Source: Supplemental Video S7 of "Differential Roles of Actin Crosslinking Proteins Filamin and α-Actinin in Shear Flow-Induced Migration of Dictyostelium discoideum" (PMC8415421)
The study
The authors expose single vegetative (growth-stage) Dictyostelium amoebae, attached to the floor of a fluidic chamber, to flowing buffer. They test what two actin crosslinking proteins, filamin and α-actinin, do in the cells' response to this mechanical stimulus.

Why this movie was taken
To compare flow strengths in wild-type cells and choose conditions for later migration experiments. Three panels side by side show wild-type cells, grown with bacteria, under continuous flow at 6 (left), 12 (middle) and 17 dyn/cm2 (right). Flow runs from right to left, as marked by the arrow labelled FLOW ON. Brightfield, 20X objective (200X magnification), no fluorescent marker. One frame every 10 s, 61 frames; the printed clock runs from 00:00 to 10:00 (min:s). The movie begins 2 min after flow was started, so there is no period before flow. No scale bar is visible in the frames seen.

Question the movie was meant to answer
How do wild-type cells behave under continuous flow, and does this differ between the three shear stresses?

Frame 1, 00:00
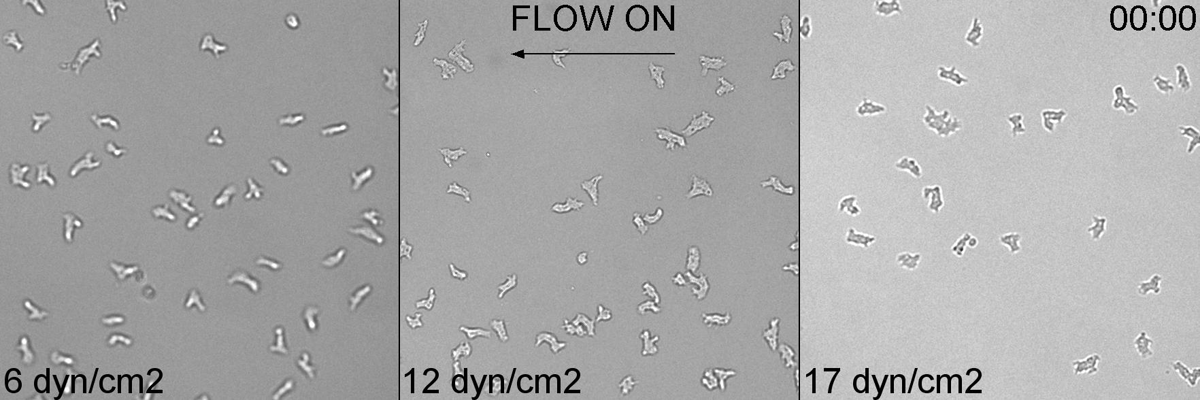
These are single growth-stage Dictyostelium amoebae, crawling cells that normally hunt bacteria. Each moves by polymerising branched actin into pseudopods at its front, gripping the floor through actin-linked adhesions, and retracting its rear with myosin II. Filamin and α-actinin crosslink the filaments into a cortex that can bear and transmit load; both are present in these wild-type cells. Buffer flow drags on the exposed cell surface and strains the cortex and adhesions. At 0.6 to 1.7 Pa, the total force is probably only tens to a few hundred piconewtons per cell. Earlier work does not agree on the response: wild-type cells at about 4 Pa moved with the flow (PMC3919814), while another wild-type strain moved almost equally upstream and downstream (PMC11592243). The test here is which way these cells go, and whether that depends on flow strength.

Two minutes into flow, cells at all three stresses remain attached and active: most are elongated or branched, with several blunt or pointed protrusions, and very few are round. The close-up at 17 dyn/cm2 shows protrusions pointing in several directions, including on one unusually large, many-lobed cell, so no shared alignment with flow is evident. A still cannot separate fronts from tails. The sparser cells at 17 dyn/cm2 could reflect detachment or simply seeding, and the panels' different cell texture may be focus.

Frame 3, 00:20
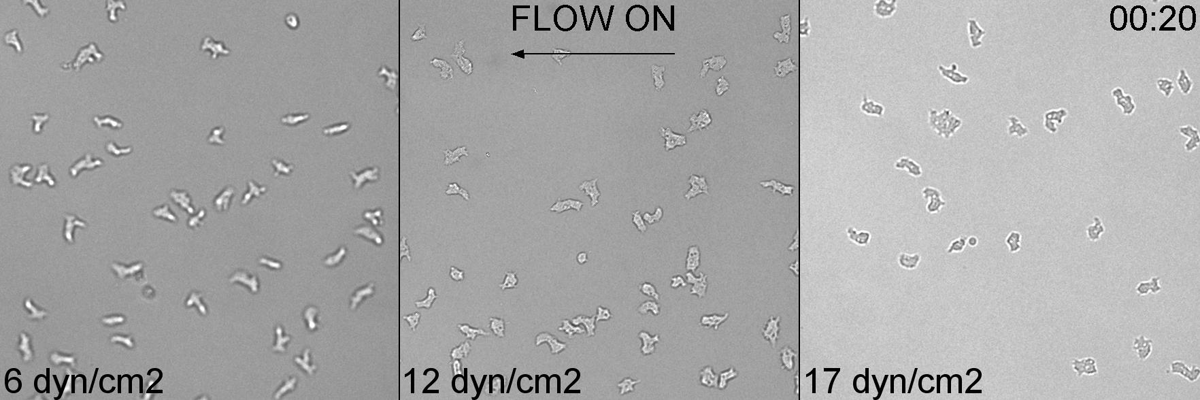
At all three stresses most cells hold their grip while rebuilding their outlines within 10 to 20 s, fast enough for local actin assembly and contraction. At 6 dyn/cm2 one small cell lengthens and thickens a pseudopod pointing upstream. Neighbours put out short arms in other directions, yet about half the cells there already edge upstream by a few hundredths of their length while almost none move back, past a round body that stays fixed. A slight directional bias is therefore present at 6 even while arms point many ways; the cells at 12 and 17 show none. At 12 dyn/cm2 two cells that were touching end to end separate, and an elongated cell pulls in to a compact, spiky shape.

At 17 dyn/cm2 several angular cells also become more compact, probably as myosin II draws in protrusions, although a small focus change could soften their corners. One cell there is lost within the first 10 s. It lay too far from the edge to have crawled out and no neighbour grew to absorb it, so drag most likely broke its adhesions. That shows detachment can contribute to the sparser population, but one loss cannot explain it.

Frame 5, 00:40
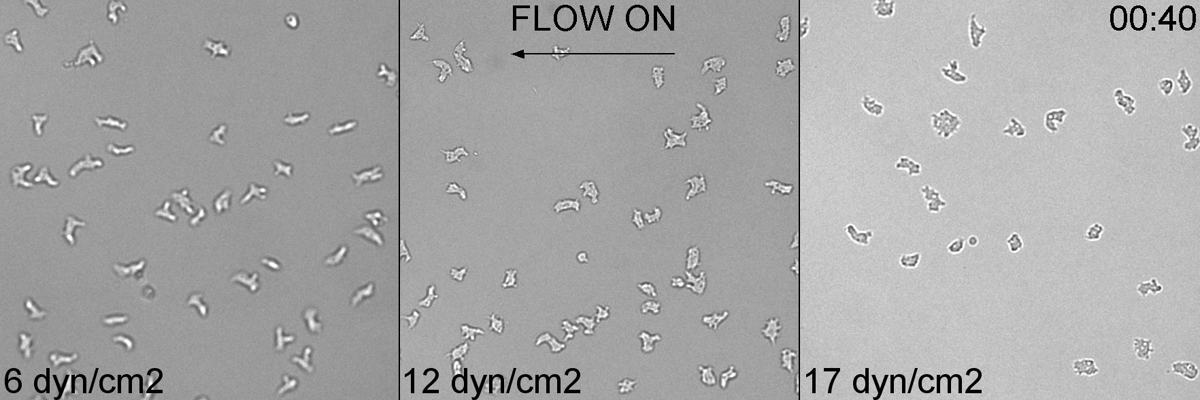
The cells remodel their edges without travelling much. Protrusion and retraction are under way at all three stresses, and only at 6 dyn/cm2 do they add up to a common direction: most cells there have edged upstream since the start of the movie, by roughly a twelfth of their length. At 17 dyn/cm2 one rounded cell pushes out a long arm mainly downstream and across the flow over 20 s, probably by local actin assembly, since drag alone would not select this one cell. Nearby, a spindle-shaped cell draws in its pointed downstream end and becomes compact, and a bean-shaped cell grows short spikes and narrows at its middle, so neighbours under the same load respond differently.

At 6 dyn/cm2 a slender cell shifts upstream by about a fifth of its length, against the drag, so its movement must be active; its neighbours follow more slowly. At 12 dyn/cm2 several cells become more angular and spiky, though sharper focus may exaggerate this. The cells at 12 and 17 show no net drift either way. No further cell disappears from the interior at 17 dyn/cm2, so the earlier loss has not become widespread detachment.

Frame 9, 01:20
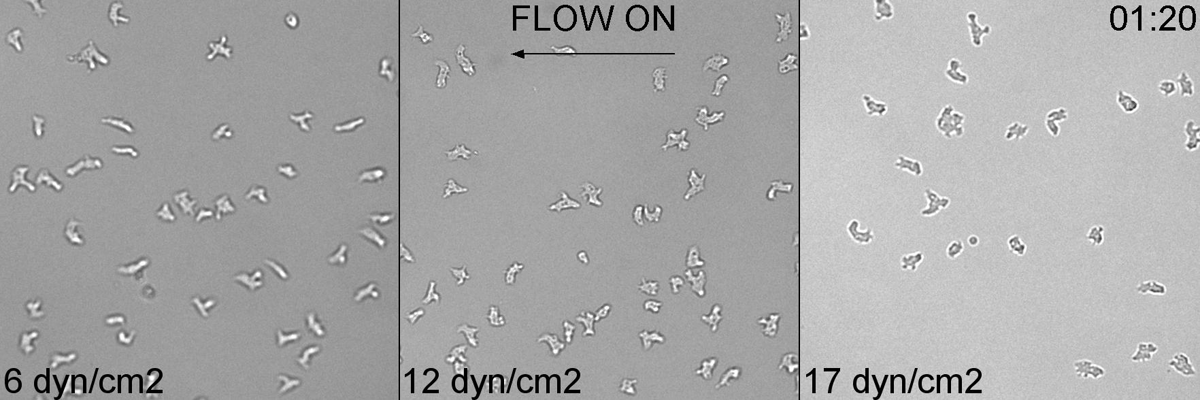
The upstream bias at 6 dyn/cm2 continues at the same pace and is now easy to see: several cells shift against the flow by about a seventh to a fifth of their length over 40 s while round, inactive bodies nearby stay fixed. This is therefore neither stage drift nor passive drag: these cells probably keep building adhesions and actin on the upstream side while myosin II draws in the rest. At 17 dyn/cm2 a few cells, including the large lobed one, edge upstream by a smaller fraction of their length, although most there barely move, and another becomes three-armed.

At 12 dyn/cm2 remodelling still outpaces travel. One cell steadily lengthens an upstream arm, but a neighbour sprouts spikes downstream, and another withdraws its arms along the flow axis and ends up lying across it. Many cells thus still run competing protrusions, and 40 s is too short to rank the stresses. No interior cell is lost, even at 17 dyn/cm2, so adhesion is holding.

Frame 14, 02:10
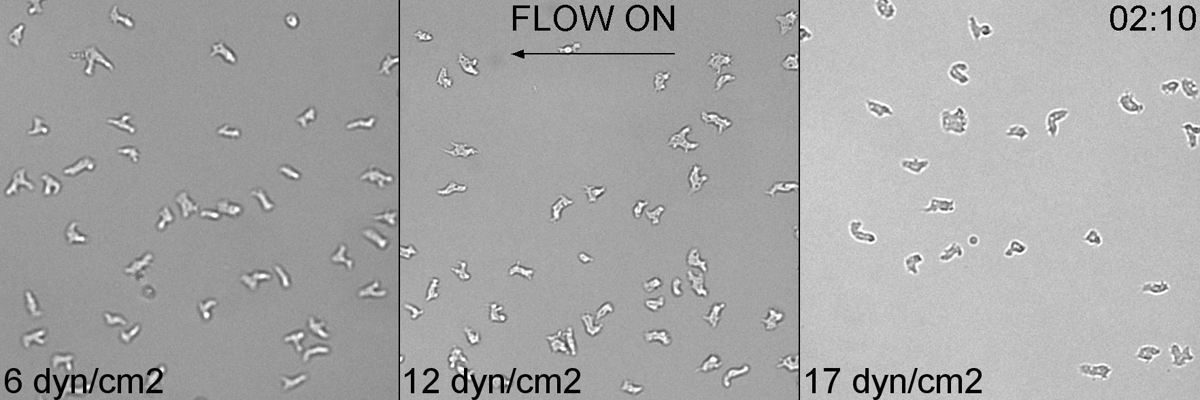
Upstream polarity is now spreading to 12 dyn/cm2, mainly through a change in which protrusions the cells keep. One branched cell ends with two arms pointing upstream and a tapered downstream end. A neighbour draws in a side arm and keeps a single upstream pseudopod, and several others grow short protrusions on that side. These cells are probably favouring actin assembly upstream while myosin II withdraws competing arms. The selection is incomplete: one cell contracts within about 20 s, then re-extends obliquely with an arm at each end.

At 6 dyn/cm2, a four-armed cell simplifies through a Y shape to one elongated body, and a compact cell lengthens along the flow axis while shifting upstream. At 17 dyn/cm2, a three-armed cell becomes elongated along the flow and several cells advance slightly upstream, past a round body that stays put. Others there still bend or turn in place, so polarity leads displacement. No interior cell is clearly lost.

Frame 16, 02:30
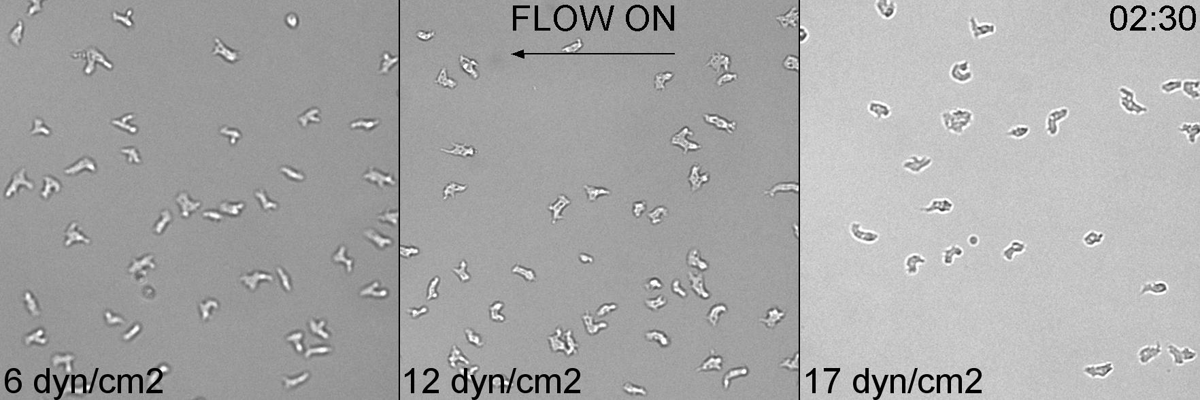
Front and rear are becoming distinct at 17 dyn/cm2, where cells are organising along the flow faster than they travel. Two cells concentrate their bodies upstream over a thinning, pointed downstream tail, while their upstream edges barely advance. Rear contraction by myosin II, with the tail still gripping the floor, probably explains this shape, although drag could help draw the tail out.

The large lobed cell there spreads its upstream edge by about a fifth of its width while its downstream edge stays almost fixed, so protrusion is leading rear retraction. A nearby round body does not move, which rules out stage drift. Other cells remain uncommitted: one withdraws a downstream arm and bends, and another elongates across the flow.

At 12 dyn/cm2, one cell contracts its long shape and a neighbour re-extends obliquely; at 6, several cells fork or grow side arms. Pseudopod selection is therefore still reversible. No interior cell is clearly lost.

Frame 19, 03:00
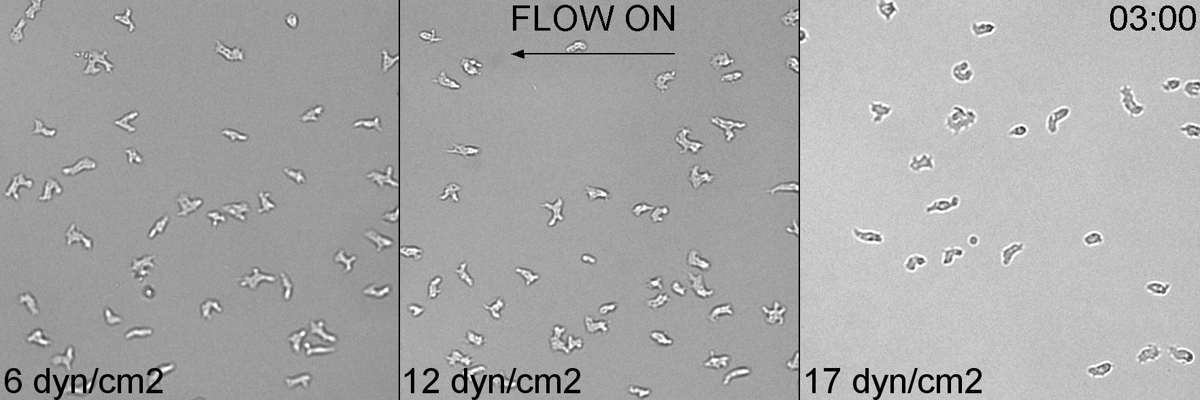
Rear retraction is now catching up with protrusion at 17 dyn/cm2, turning polarity into short upstream steps. The large lobed cell pushes its upstream edge farther forward, and its previously anchored downstream edge now follows. One tailed cell extends a pointed front within 10 s while its tail shortens and thickens into the body. It ends about a sixth of its length upstream, past an immobile round body. Myosin II contraction and release of rear adhesions probably drive the tail in, because drag would oppose this movement.

The two processes remain loosely coupled: a smaller tailed cell shortens its tail without advancing, and the lead cell's front then hooks sideways. A neighbour becomes three-armed.

At 6 dyn/cm2, one cell loses a side arm and another lengthens along the flow as it moves upstream; sharper focus may exaggerate spikes elsewhere. At 12, a slender cell edges upstream, but others branch, so pseudopods still compete. No interior cell is clearly lost.

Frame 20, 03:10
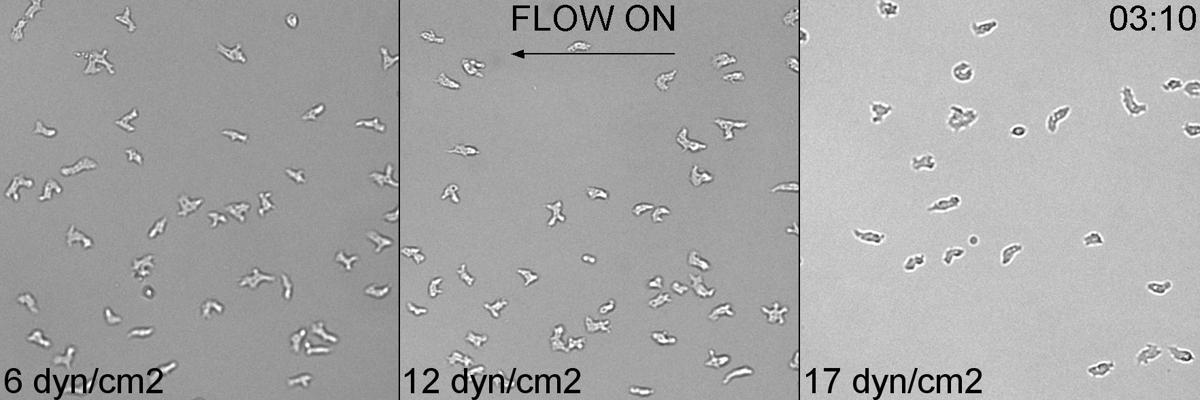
Upstream selection of protrusions becomes clearer at 12 dyn/cm2, as cells withdraw downstream arms and strengthen upstream ones. A four-armed cell shortens its thin downstream arm by about a fifth of its width and spreads an upstream foot. Drag would tend to draw that arm out, so active contraction, probably by myosin II with adhesion release, best explains its loss. A curved neighbour extends its upstream tip by about a tenth of its length while its downstream side barely moves, consistent with actin assembly leading. A three-armed cell edges upstream by less than a tenth of its length yet keeps its side arm, so advance does not require a single pseudopod.

A small speck stuck to the floor does not move, which rules out stage drift. Several other cells only reshape.

At 6 and 17 dyn/cm2 most changes are local; at 17, one rounded cell fills in its edge notch, though focus may contribute. No interior cell is clearly lost.

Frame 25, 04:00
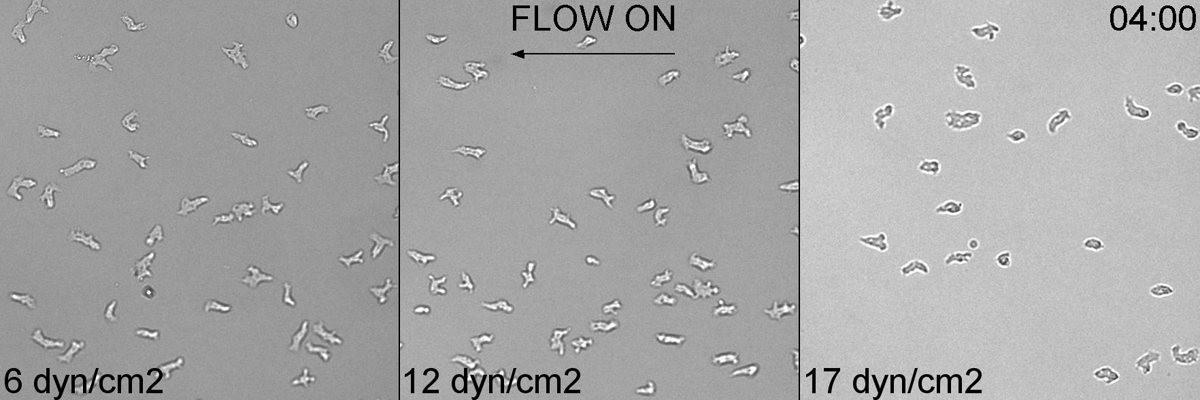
The upstream bias now produces small net steps at all three stresses. At 6 dyn/cm2, several cells move upstream by up to about a quarter of their length past two fixed round bodies, though another moves downstream. At 12 dyn/cm2, several cells advance by a similar fraction while elongating along the flow. One splits its upstream edge into two arms and then lengthens one obliquely, so competition continues even at the favoured side. Actin probably builds both arms before one is stabilised. Another cell stretches across the flow instead. A small two-lobed body changes shape and extends slightly upstream, so it is probably a living cell.

At 17 dyn/cm2, a compact cell steps upstream by about a third of its length, and a tailed cell pulls in its rear while its front barely moves, consistent with myosin II contraction. An oblique neighbour collapses toward its downstream end, so polarity remains reversible. No interior cell is lost.

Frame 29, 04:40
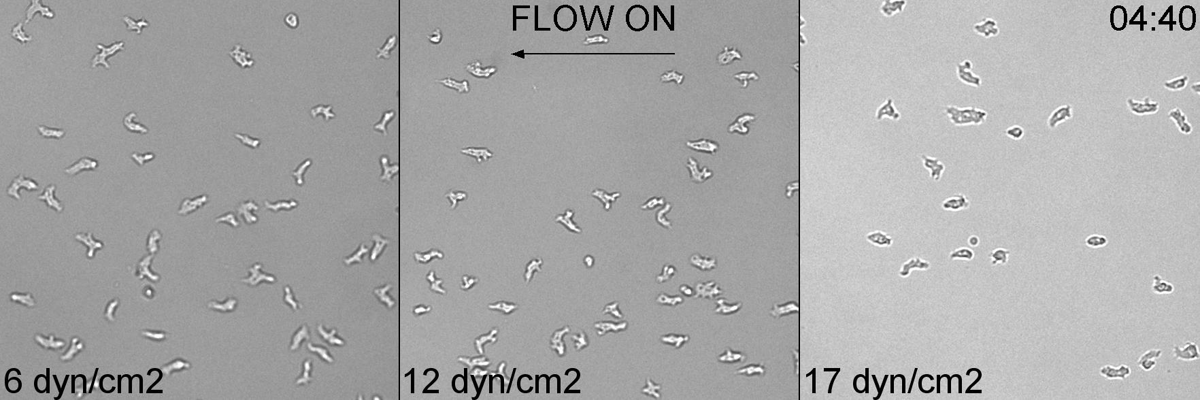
Upstream bias now works through elongation: cells build one upstream arm faster than they pull in the rear. At 6 dyn/cm2, a three-armed cell lengthens by about half over 40 s; its upstream tip advances steadily while its downstream end barely moves. Actin assembly is probably leading, with rear adhesions holding until myosin II contraction catches up. A crescent-shaped neighbour shows selection directly, extending one of its two upstream arms while the other shortens. Round bodies stay fixed, excluding drift. A branched cell abruptly loses a beaded downstream trail between 04:30 and 04:40, perhaps retraction-fibre remnants or attached material that tore free.

At 12 dyn/cm2, several cells straighten and step upstream by about a quarter of their length, but the two-lobed cell rounds up. At 17, a curved cell straightens along the flow and an arrow-shaped one draws in its tail more than its front advances. Others there reshape across the flow or become spiky without advancing. No interior cell is clearly lost.

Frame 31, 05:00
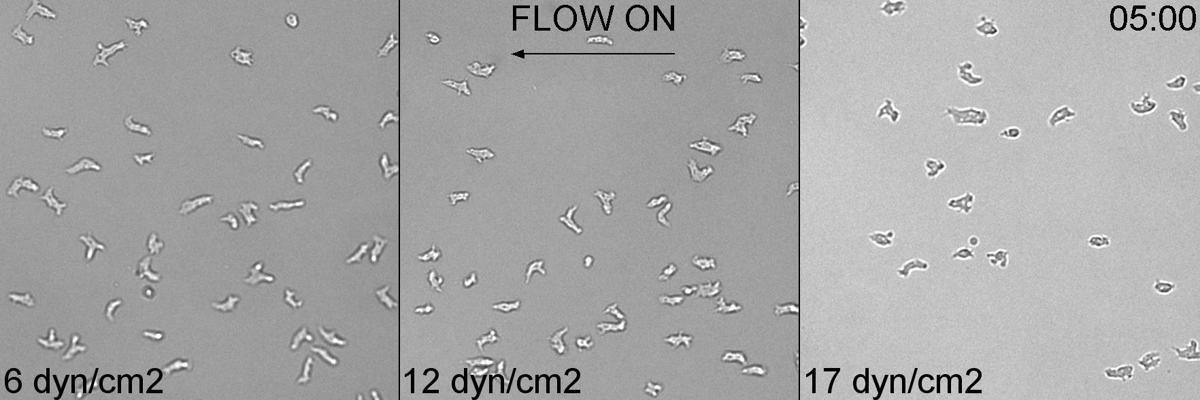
Cells continue in short cycles of upstream extension and rear retraction, and neighbours are in different phases. At 6 dyn/cm2, a hooked cell extends its upstream tip by about a fifth of its length while its curled downstream end stays anchored, as expected if actin assembly leads. A small elongated neighbour does the reverse: its downstream end moves in about twice as far as its front advances, probably through myosin II contraction and adhesion release. Another cell there sprouts an arm across the flow.

At 12 dyn/cm2, a compact star-shaped cell shifts upstream by roughly a quarter of its width. One slender cell bends as it grows an upstream arm, while another forks into a Y.

At 17 dyn/cm2, a spindle-shaped cell splays its upstream edge into several prongs within 10 s, then draws in its rear and becomes triangular. A small drop-shaped cell instead slips downstream by about a quarter of its length while a round body stays fixed; drag or active crawling could explain this. No interior cell is clearly lost.

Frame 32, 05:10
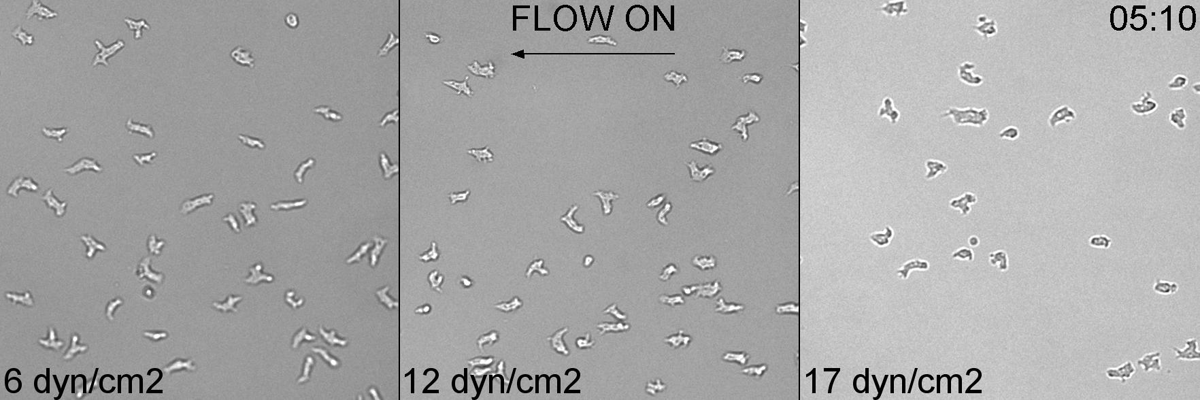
Pseudopod competition and the extension-retraction cycle continue, with little net travel in these 10 s. At 6 dyn/cm2 the hooked cell moves into its next phase: its upstream tip gains about a tenth of its length while the curled downstream end, anchored until now, begins to shorten. Actin assembly probably still leads, with myosin II now drawing in the rear. A small neighbour lengthens its upstream arm while its downstream edge stays put.

Selection is still not exclusive. A long cell nearby turns a side knob into a distinct arm pointing across the flow, while its main upstream tip stops advancing, so one front may be gaining at another's expense.

At 12 dyn/cm2, a hook-shaped cell gathers into a compact, several-armed body. At 17, a three-legged cell becomes more compact and others reshape in place. No interior cell is clearly lost, so adhesion continues to hold at all three stresses.

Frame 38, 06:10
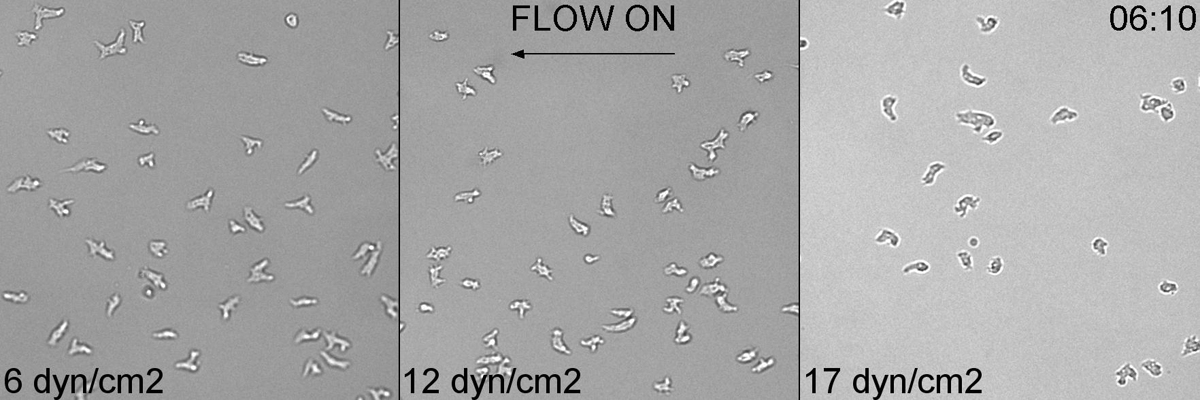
The upstream bias now adds up to travel in most cells at 6 and 12 dyn/cm2, where a minute allows extension and rear retraction to combine. A typical cell gains about a tenth of its length at 6 and a fifth at 12, and the fastest gain about a third or slightly more. Round bodies at 6 stay fixed, so these cells are crawling.

At 17 dyn/cm2, movement is less uniform. The large lobed cell moves upstream by roughly a quarter of its length. A slender cell pulls in its forked downstream end without lasting frontal advance, probably through myosin II, while a triangular cell re-extends obliquely in place. One small teardrop-shaped cell moves about its own length downstream until it nears the large cell. Its gradual progress shows it is still attached; it could be crawling or slipping under drag.

At 12, one cell vanishes between 05:40 and 05:50, surely by detachment since it lay far from any edge. In the same 10 s a speck is swept off the floor nearby and two neighbouring cells contract abruptly at both ends, losing about a fifth of their area, but keep their grip. A brief local disturbance, such as passing debris or a bubble, could have torn one cell away and triggered or forced the contraction of the others.

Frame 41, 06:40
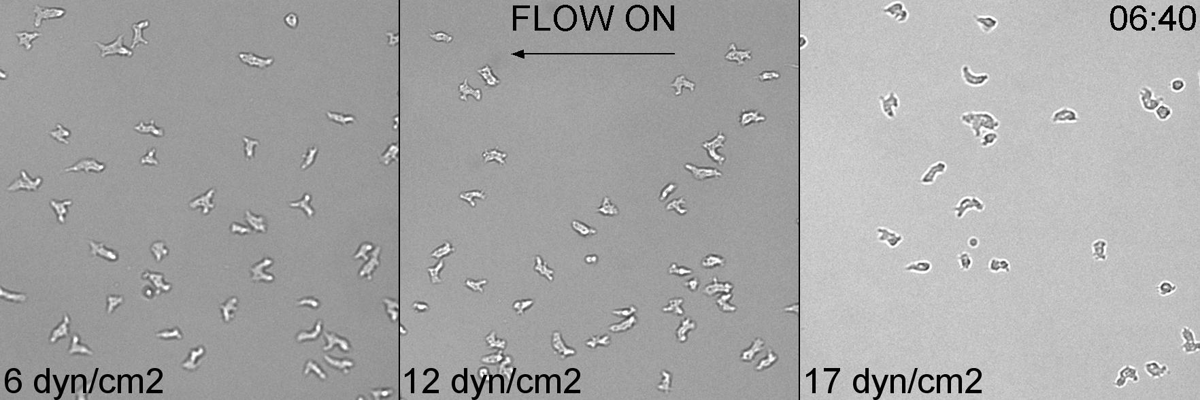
Most cells at 6 and 12 dyn/cm2 keep crawling against the flow, typically gaining about a twentieth of their length in 30 s, and the fastest about a sixth, while round bodies at 6 stay fixed. The bias still has exceptions: one small cell at 12 slides gradually downstream, and at 6 a Y-shaped cell rearranges to lie across the flow.

At 17 dyn/cm2, remodelling again exceeds travel. The large lobed cell draws in its downstream edge slightly more than its front advances, while lengthening a side arm across the flow. A cell touching a neighbour likewise pushes a lobe sideways, then bends into it. Drag acts along the flow, so these arms probably reflect local actin assembly that escapes the upstream bias. An arched cell extends its upstream end by about a fifth of its length with its downstream end anchored, so extension is leading there.

The teardrop-shaped cell shifts downstream by another quarter of its length. No interior cell is clearly lost.

